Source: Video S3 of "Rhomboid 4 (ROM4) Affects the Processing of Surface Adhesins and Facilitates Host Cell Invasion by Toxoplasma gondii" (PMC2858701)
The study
The authors replaced the endogenous TgROM4 gene and left only an HA9-tagged copy that can be switched off with anhydrotetracycline (Atc). They compare parasites grown with and without Atc in assays of growth, host cell invasion, motility and surface adhesins.

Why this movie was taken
It is one of the time-lapse recordings used to look at motility. It shows conditional knockout clone cKO2 without Atc, so the tagged TgROM4 copy is not switched off; this is the untreated comparison for the same clone grown 96 h in Atc. Freshly harvested extracellular tachyzoites are in Ringer's medium on BSA-coated glass at 37°C, with no host cells added. Single grey panel from a phase-contrast microscope, 40×, low light, no fluorescent marker. Images were taken with about 1 s between exposures (50–100 ms each); 75 frames, played at 7 fps. No clock or scale bar is visible in the two frames seen. The caption cites Fig. 6A, but the motility composites are in Fig. 5A.

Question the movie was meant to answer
How, if at all, do individual untreated cKO2 parasites move on the coated glass?

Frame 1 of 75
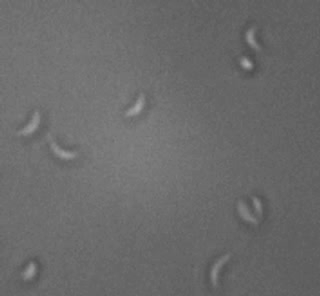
These are free *Toxoplasma* tachyzoites, single-celled parasites caught between hosts, with only coated glass to grip. From other work, a tachyzoite glides without cilia or changes of shape. Micronemes at its apical end release transmembrane adhesins such as MIC2, which bind the substrate. Myosin A, anchored in the inner membrane complex, works on short actin filaments beneath the plasma membrane to drive the adhesins rearward, so the cell moves forward. Rhomboid proteases, with TgROM4 on the parasite surface a main candidate, cut adhesins within the membrane and release their grip. On glass, tachyzoites typically circle, glide helically or twirl upright on their posterior end. Here the tagged TgROM4 remains switched on, so the movie asks which of these movements the clone performs when the protease is available.

About nine parasites are present. Most lie on their sides, their crescent form held by the cortical microtubules and inner membrane complex. Two look short and compact, probably because they are tilted or upright and seen nearly end-on, though rounded, unhealthy cells are possible. Two lie side by side toward the lower right, either chance neighbours or sisters not fully separated. One frame cannot show which cells are attached or gliding, or which end leads.

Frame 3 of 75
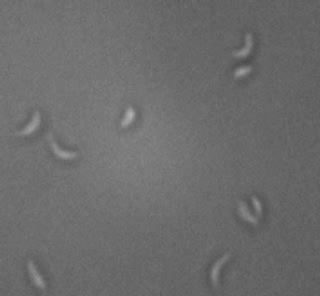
Some parasites are moving within about 2 s, while five others hold their places, so neither stage drift nor a loss of adhesion by the whole population explains the change. The upper-right crescent rolls about its long axis: its curve opens to one side, passes through an apparently straight profile, then opens to the other as the cell shifts. Its fixed curvature makes this roll visible, and roll coupled to advance would fit the start of helical gliding, probably with adhesins drawn rearward along a spiral path. The central parasite travels under half a body length and foreshortens, so it is probably tilting or rolling too.

The compact lower-left cell comes into view as a slender crescent, which supports tilting over rounding; its counterpart beside the rolling cell also lengthens and swings. The central cell and upper-right pair shift in roughly the same direction, so fluid flow acting on loosely held cells remains possible. The five still cells may be firmly attached or inactive.

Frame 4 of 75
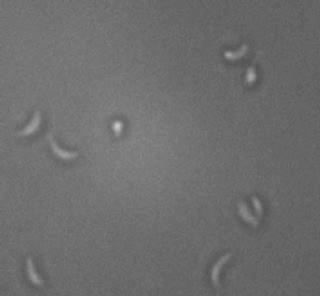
The active parasites are turning in three dimensions, and the split between moving and still cells persists. The central tachyzoite shrinks to a compact, bright profile within about 1 s, so it has probably tipped nearly end-on. Much of its half-body-length shift could be pivoting over its lower end, but that end also moves on, so some travel is likely. It could be rising to twirl or passing through an upright phase of a helical glide.

The upper-right crescent advances toward its left end, which brightens as the profile shortens, consistent with that end tilting out of the plane. Its compact neighbour swings and shifts the opposite way. This divergence weakens the earlier idea that shared flow carries the pair, and favours each cell being driven by its own adhesin-coupled motor, though Brownian tumbling of loosely held cells is not excluded. The lower-left parasite regains a curved profile with little travel, as expected from rolling. The same five cells stay put.

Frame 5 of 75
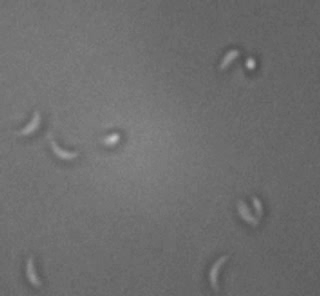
The three most active tachyzoites keep reorienting and shifting, at a pace that points to active propulsion. The upper-right crescent now curves the opposite way and its left end has swung round, consistent with another roll about its long axis combined with a turn. Its neighbour moves about a third of a body length toward that pair's upper side and shrinks to a bright spot, so it has probably tipped nearly end-on.

The central parasite shifts nearly half a body length and its profile swings from upright toward sideways as it lengthens. Its bright end moves, which argues against twirling in place about that end, though pivoting over the other remains possible.

Taking the usual 6–7 µm body length, these are steps of about 2–3 µm in a second, well above expected Brownian displacement and within known gliding speeds; this weakens the tumbling explanation, although tilting inflates apparent travel. Four of the still cells hold position; the lower-right crescent shifts too little to call gliding.

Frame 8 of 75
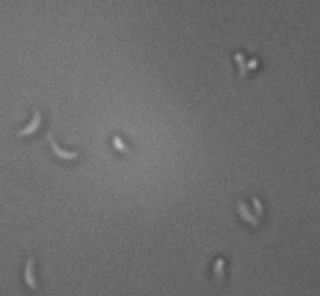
The active tachyzoites are now mostly tipping and pivoting on the glass rather than travelling, probably as one end stays attached while motor-driven adhesins work around it. The central parasite swings through an end-on profile and out to the other side in about 3 s, moving only about a quarter of a body length. This makes the start of twirling more plausible than the last note suggested, although a full turn is not yet shown.

The lower-right crescent, until now almost still, joins in: it straightens in profile, as if rolling, then shortens toward a brighter upper end, so it is probably rising upright. Its earlier stillness was therefore a pause, not inability to move.

The upper-right crescent swings steeply and shifts about a third of a body length within one second, up against its neighbour, which stays nearly end-on in place. The lower-left cell turns slightly, while the two left crescents and the side-by-side pair remain still.

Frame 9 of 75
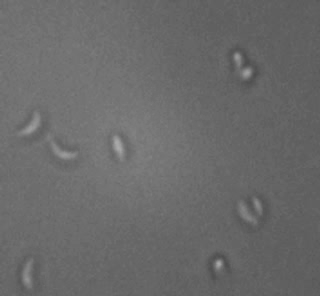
The lower-right lone tachyzoite finishes tipping up: its faint lower part nearly disappears while its bright end stays in place, leaving an almost end-on profile. It has gone from lying on its side to standing up with little travel. From other work, that is the posture from which tachyzoites twirl on their posterior end, but this cell has not yet shown any spin.

The central parasite does the reverse, lengthening again while its upper end barely moves, so it is probably lowering itself around a held point. Tipping up and down could be part of twirling or a stalled helical glide.

In the upper-right pair, the compact cell jumps about a third of a body length to the crescent's lower end while still nearly end-on. Its raised end may be sweeping around an attached base, or the cell may be sliding; contact between the two could also steer it. The crescent foreshortens with its bright end nearly fixed.

The lower-left cell pivots slightly, and the other four remain still.

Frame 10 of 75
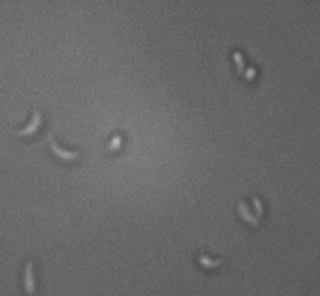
The lower-right tachyzoite stays upright for only about a second before swinging back down. Its bright end moves about half a body length leftward and a curved, fainter tail reappears behind it, lying near where the bright end had been. The cell may be pivoting over an attached base, probably as the motor pulls on adhesins there, or it may be gliding forward with the bright end leading; if the tail follows, gliding is favoured.

The central parasite tips nearly end-on again, with its faint part now extending to the other side of its bright end. This repeated tipping with little net travel supports motion around a held point, as in twirling, but one-second sampling cannot show the direction of spin.

The lower-left cell straightens in profile and slips slightly along its long axis, which suggests roll coupled to a small advance. The compact upper-right cell edges away from the crescent, so the two are not stuck together. The other four remain still.

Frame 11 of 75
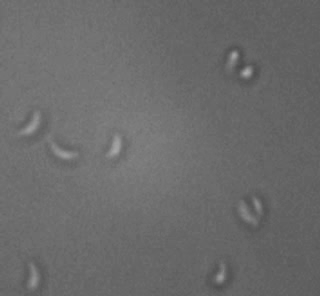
The lower-right tachyzoite now looks anchored at its faint end: that end stays put while the bright end swings through about a quarter turn, from pointing left to pointing down. Since the tail did not follow the bright end, pivoting over an attached base is favoured over the forward glide left open in the last note. Adhesins held at that base, with the motor pulling on them, would probably swing the free end around. This fits early twirling, but one step per second cannot distinguish a quarter turn one way from three-quarters the other.

The central parasite lowers itself again, lengthening from a near end-on spot into a gently curved profile, with little net travel. The upper-right crescent swings its faint end across while its bright end barely moves; its still-compact neighbour shifts only slightly. The lower-left cell regains its curve, consistent with rolling, but shows no sustained advance. The other four remain still.

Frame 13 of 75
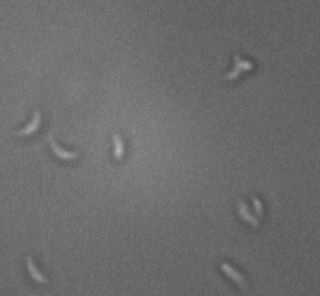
The lower-right tachyzoite keeps one end almost fixed while the other swings onward, which strengthens the case for an anchored pivot. Over the first second it lowers into a curved profile. In the next, its free end sweeps roughly 60° from pointing down and slightly left to pointing down and right. Taken with its earlier swing, the steps all fit one rotational direction, as motor-driven pulling on adhesins at a held base would produce. A full turn is still not shown, and the cell now lies fairly flat, so this is not yet clear upright twirling.

In the upper-right pair, the compact cell tips fully end-on, then lowers toward the crescent, whose tail swings outward. They now touch or overlap, so contact may be steering both.

The central parasite straightens and swings its lower end across in the second step with little travel, consistent with rolling. The lower-left cell turns about 30° with a small shift, then pauses. The other four remain still.

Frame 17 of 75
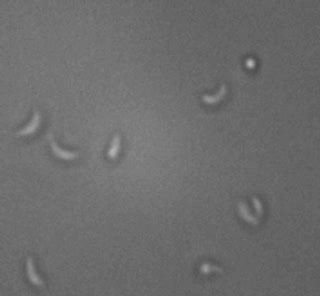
The upper-right crescent now shows the clearest forward gliding so far. It separates from its neighbour, flips its curve from one side to the other within about 1 s, then slides along its own arc, lower end first, with the tail following. Its centre has moved about one body length in 4 s, within known gliding speeds. A roll followed by an arc is the known pattern of helical gliding, which probably needs adhesins both to grip and to be released at the rear. Its neighbour stays behind and tips end-on, so drag or flow is unlikely to explain the departure.

The lower-right parasite rises end-on for about 2 s, then lowers with its free end pointing left, its base near the same spot. This strengthens the anchored pivot, but the last visible swing, from down to left, no longer supports the single rotation direction I suggested, unless a larger turn fell between exposures.

The central and lower-left cells only tilt slightly; the other four remain still.

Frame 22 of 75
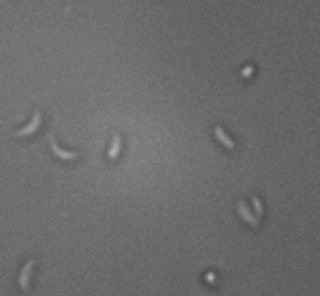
The upper-right tachyzoite has settled into helical gliding, now shown by repetition rather than by a single roll and slide. Its leading lower end points left, flips rightward within about 1 s, then sweeps back left over about 3 s as the cell passes through a straight profile into its arc, and then flips again. Each cycle of about 4 s carries it roughly one body length the same way, or about 1.5–2 µm/s if it is the usual size. Adhesins are probably drawn rearward along a spiral path, so the rigid crescent must roll as it advances; repeated progress implies old contacts are released, though the movie cannot show TgROM4 doing this.

Its former neighbour stays nearly end-on, wobbling. The lower-right cell also stands up, its bright end wandering within about half a body length in no consistent direction, so twirling remains unproven. The lower-left cell swings about 40° with little travel. The central cell pauses, showing activity is intermittent; the other four stay still.

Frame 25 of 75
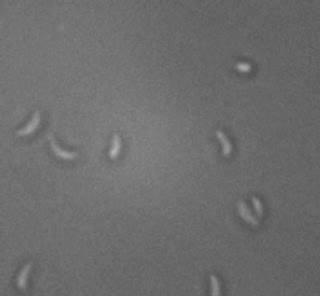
The helical glider stalls partway through a cycle. In the first second it rolls from a straight profile into its arc and its leading end swings down, as in earlier cycles, but over the next two seconds it barely moves. In all it covers less than a fifth of a body length, where its previous pace predicted most of one. Gliding therefore comes in bouts, perhaps because motor activity drops or the adhesive contacts no longer give productive traction; the movie cannot tell which.

The lower-right parasite comes down from its upright posture. Its free end points down and left, then swings directly down past the field edge, while the faint end stays near the spot where it stood, supporting an anchored pivot. The lower-left cell swings about 40° and shifts under half a body length, then swings back within a second, so it rocks around a loose contact without net progress. The glider's former neighbour tilts only slightly off its end and is still nearly upright. The central parasite and the four inactive cells essentially hold still.

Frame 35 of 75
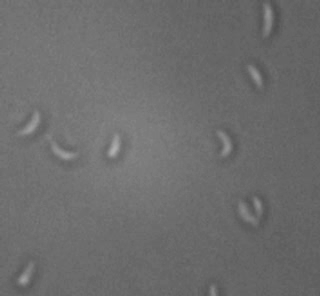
The helical glider stays stalled for the whole interval of about 10 s. Its only clear change is a partial roll, when its lower end swings left and its profile deepens into an arc within about 1 s and then holds. Roll without advance suggests the motor can still turn the cell, but its adhesins no longer give traction that carries it forward.

A new tachyzoite enters from the upper right, following its long axis by roughly two-thirds of a body length in about 2 s. That is about 2 µm/s at the usual size, so gliding is likely, though a loose cell drifting in is not yet excluded.

The glider's former neighbour, still nearly upright at first, drops onto its side within about 1 s and shifts about half a body length, then tilts and swings 20–30° back and forth with little further travel. The lower-right parasite stands up for a moment, then lowers again near the same spot, again without a proven spin. The lower-left cell swings by about 65° in a single second, then rocks more gently. The central cell and the four inactive cells hold still.

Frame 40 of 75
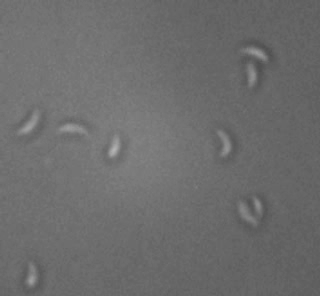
A crescent on the left, among the cells I had called inactive, starts circular gliding, so its stillness was a pause. Its leading end heads right, curls up and then back left, with the tail following along the curve. It traces roughly half a counterclockwise circle in 5 s, about 1.5 body lengths, or 2 µm/s at the usual size. In other work, tachyzoites circle counterclockwise while lying on one side. The curve stays turned inward, so the fixed crescent shape probably sets the path as adhesins are drawn rearward along the side in contact.

The newcomer advances a further body length at a similar pace while nearby cells hold position, favouring gliding over drift. Beside the glider's former neighbour, its lower, leading end then stops while its other end swings left, perhaps because contact obstructs it or adhesion holds that end.

The lower-right parasite leaves view, by pivoting or travelling. The lower-left cell and the former neighbour turn slightly; the helical glider stays stalled, and the remaining cells are still.

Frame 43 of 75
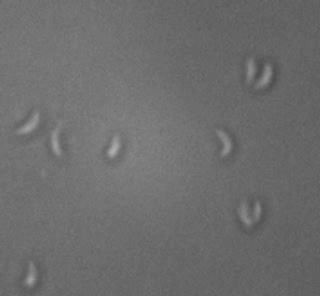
The left crescent keeps gliding in a circle, still counterclockwise. Its leading end turns from left to down and slightly right while its tail follows and its curve stays turned inward. Including the last interval, it has covered roughly three-quarters of a circle. It moves about 0.7 body length in 3 s, slowing in the last second, so adhesin traction is probably continuing but weakening.

The newcomer at upper right now pivots more than it glides. One end stays almost fixed while the other sweeps about 90° from left to down, overlapping its neighbour before the two lie side by side. Its curve also flips, suggesting a roll. A held end with the motor still active would fit, though contact may steer it, and overlap leaves a small chance that identities swapped.

The lower-right pair moves for the first time, both members turning about 20–30° in the last second. They may be joined, or one may be pushing the other. The stalled helical glider and the remaining cells essentially hold still.

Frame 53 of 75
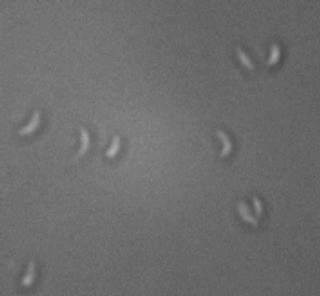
The left crescent completes its circle and goes past it, the clearest sustained circular glide so far. Over about 7 s its leading end turns from down through right to up, another half circle counterclockwise with the tail following; counting from its start, it has made about one and a quarter turns. It covers roughly 1.3 body lengths, about 1.2 µm/s at the usual size, then nearly stops. Its pace never returns to the first 2 µm/s, so the slowing already visible in the last interval was the start of a lasting decline, probably of motor activity or traction. It stops short of its central neighbour, so collision does not explain this pause.

The lower-right pair swings back to its former posture within about 2 s, both members together. The earlier turn was thus a brief deflection; an elastic link between them would explain the return, but so would two coordinated pivots.

The upper-right pair touch and tilt almost in place, then in the last second both jump upward and diverge, the right cell by most of a body length and the left by more than half. That is faster than either glider has moved. Still cells nearby argue against broad flow, but a brief local disturbance is not excluded. The lower-left cell rocks slightly, and the helical glider remains stalled.

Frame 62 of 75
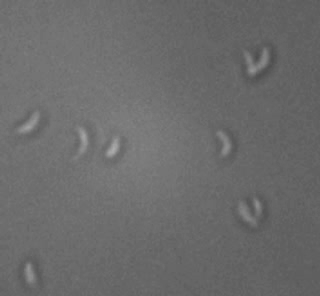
The upper-right tachyzoites remain motile, but they now turn, tip and roll against each other instead of gliding away. Their separation was brief: within 2 s both shift back down by nearly half a body length, the right cell stands end-on for at least a second, and the left cell swings through roughly a right angle. The right cell then lowers into a full crescent while its partner swings back upright, and their lower ends meet and overlap. Motor-driven pulling on locally held adhesins probably tips them up and down. Renewed contact may steer or tether them, but cell–cell adhesion is not shown.

The lower-left cell reverses its lean by about 30°, most of it in one step near the end. In the last second its bright lower end fades until the shortened profile is evenly bright, so it probably changes tilt on the glass without advancing. The circular glider stays paused, so its motion also comes in bouts. The helical glider, central cell, its left neighbour and lower-right pair essentially hold still, which argues against a general flow.

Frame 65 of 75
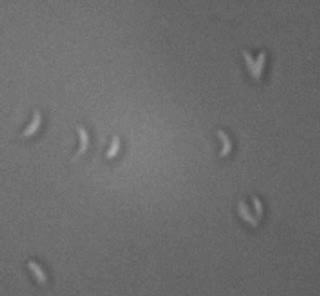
The right-hand tachyzoite of the upper pair rises and lowers again within about 2 s, so its motor and substrate grip remain active without producing travel. It shrinks to a single bright end-on spot, then lies back with nearly its earlier heading but a straighter profile, which suggests a partial roll. When upright it is visibly apart from its partner, so the touching lower ends are not firmly joined. This weakens the tethering idea; the cell probably pivots over its own adhesive contact with the glass. A full spin between exposures can't be excluded, so twirling remains unproven.

The circular glider remains paused, both its ends fixed in place. The far-left crescent, still until now, turns by about 14° and shifts by a tenth of a body length or so, too little to call gliding; it shows only that its attachment allows some movement. The lower-left cell tips up at one end, then lies flat, its lean increased and its body shifted by about a third of a length. The remaining cells hold still.

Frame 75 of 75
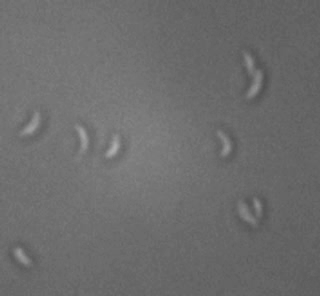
The right-hand member of the upper pair pivots around one held end, the clearest anchored swing so far. The end beside its partner stays within about a third of a body length while the free end goes from pointing up to down-right within 2 s, tips up and lowers again, then swings to down-left: roughly half a turn, apparently clockwise. Clockwise is the known twirling direction (PMC3906025), but the first sweep was barely sampled and no full turn is shown. Because the held end stays at the partner's lower tip, tethering remains possible, despite their earlier moment apart.

The lower-left cell advances about three-quarters of a body length toward its upper-left end in uneven steps, changing its lean. It is therefore not just rocking, though its slow pace suggests weak or intermittent traction. The circular glider stirs near the end, turning about 10° counterclockwise within 2 s, its earlier direction, but hardly travels. The other cells show no clear travel.

Overall, untreated cKO2 parasites glide helically and in circles, pivot and pause; sustained twirling is unproven. Only comparison with Atc-treated parasites can reveal TgROM4's contribution.

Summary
Tachyzoites probably glide by using myosin A and short actin filaments to draw substrate-bound adhesins rearward; proteases such as TgROM4 are thought to help release them. No molecule is visible here. With about 1 s per frame, the central cell shifted by more than a body length within 8 s while tipping and rolling, then essentially stopped by about 15 s. One upper-right cell glided helically from about 13 to 22 s, flipping its curve with each advance, then stalled at 22–25 s and did not travel again. A lower-right cell stood up and pivoted from 5 s until it left view at about 37 s. A left crescent, still until about 35 s, made one and a quarter counterclockwise turns by about 53 s, slowing steadily, then paused, apart from a turn of about 10° near 73 s. A newcomer glided in at about 33–39 s, then pivoted beside another cell. The lower-left cell rocked, then slowly advanced after 65 s. The far-left crescent turned slightly near 65 s but never clearly travelled.

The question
Untreated cKO2 parasites move individually by helical gliding (frames 13–22), by counterclockwise circular gliding (frames 35–53) and by pivoting around a held end (frames 10–17 and 65–75), with long pauses between or after. Estimated speeds reach about 2 µm/s, assuming a usual body length. The movie answers partly. It clearly shows that the clone can glide in both modes, and neighbours that stay still argue against flow. Sustained twirling is unproven, because upright cells were sampled too coarsely to follow a full spin. About ten cells cannot give reliable frequencies, and TgROM4's role needs the Atc-treated comparison.

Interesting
1. Gliding started and stopped without obvious collisions: the circular glider began after about 35 s of stillness, and the helical glider stayed stalled for about 50 s. Bursts of calcium-triggered microneme secretion, or lost traction, could explain this. The pattern is clear, the cause a guess. Test with a calcium reporter and longer recordings.

2. The lower-right pair turned together by about 20° at frame 43 and was back in its original posture within about 2 s, where it stayed. This could reflect an elastic link, such as incomplete separation of sisters, or two coordinated pivots. The quick return is clear, the link unsure. Test with membrane and inner membrane complex markers, and faster imaging.

3. The newcomer stopped travelling on meeting another parasite and then pivoted beside it. Contact might obstruct it, or surface adhesins might hold the cells together; coincidence is possible with one case. Test by comparing stopping rates at many encounters with those of isolated cells, with and without Atc.

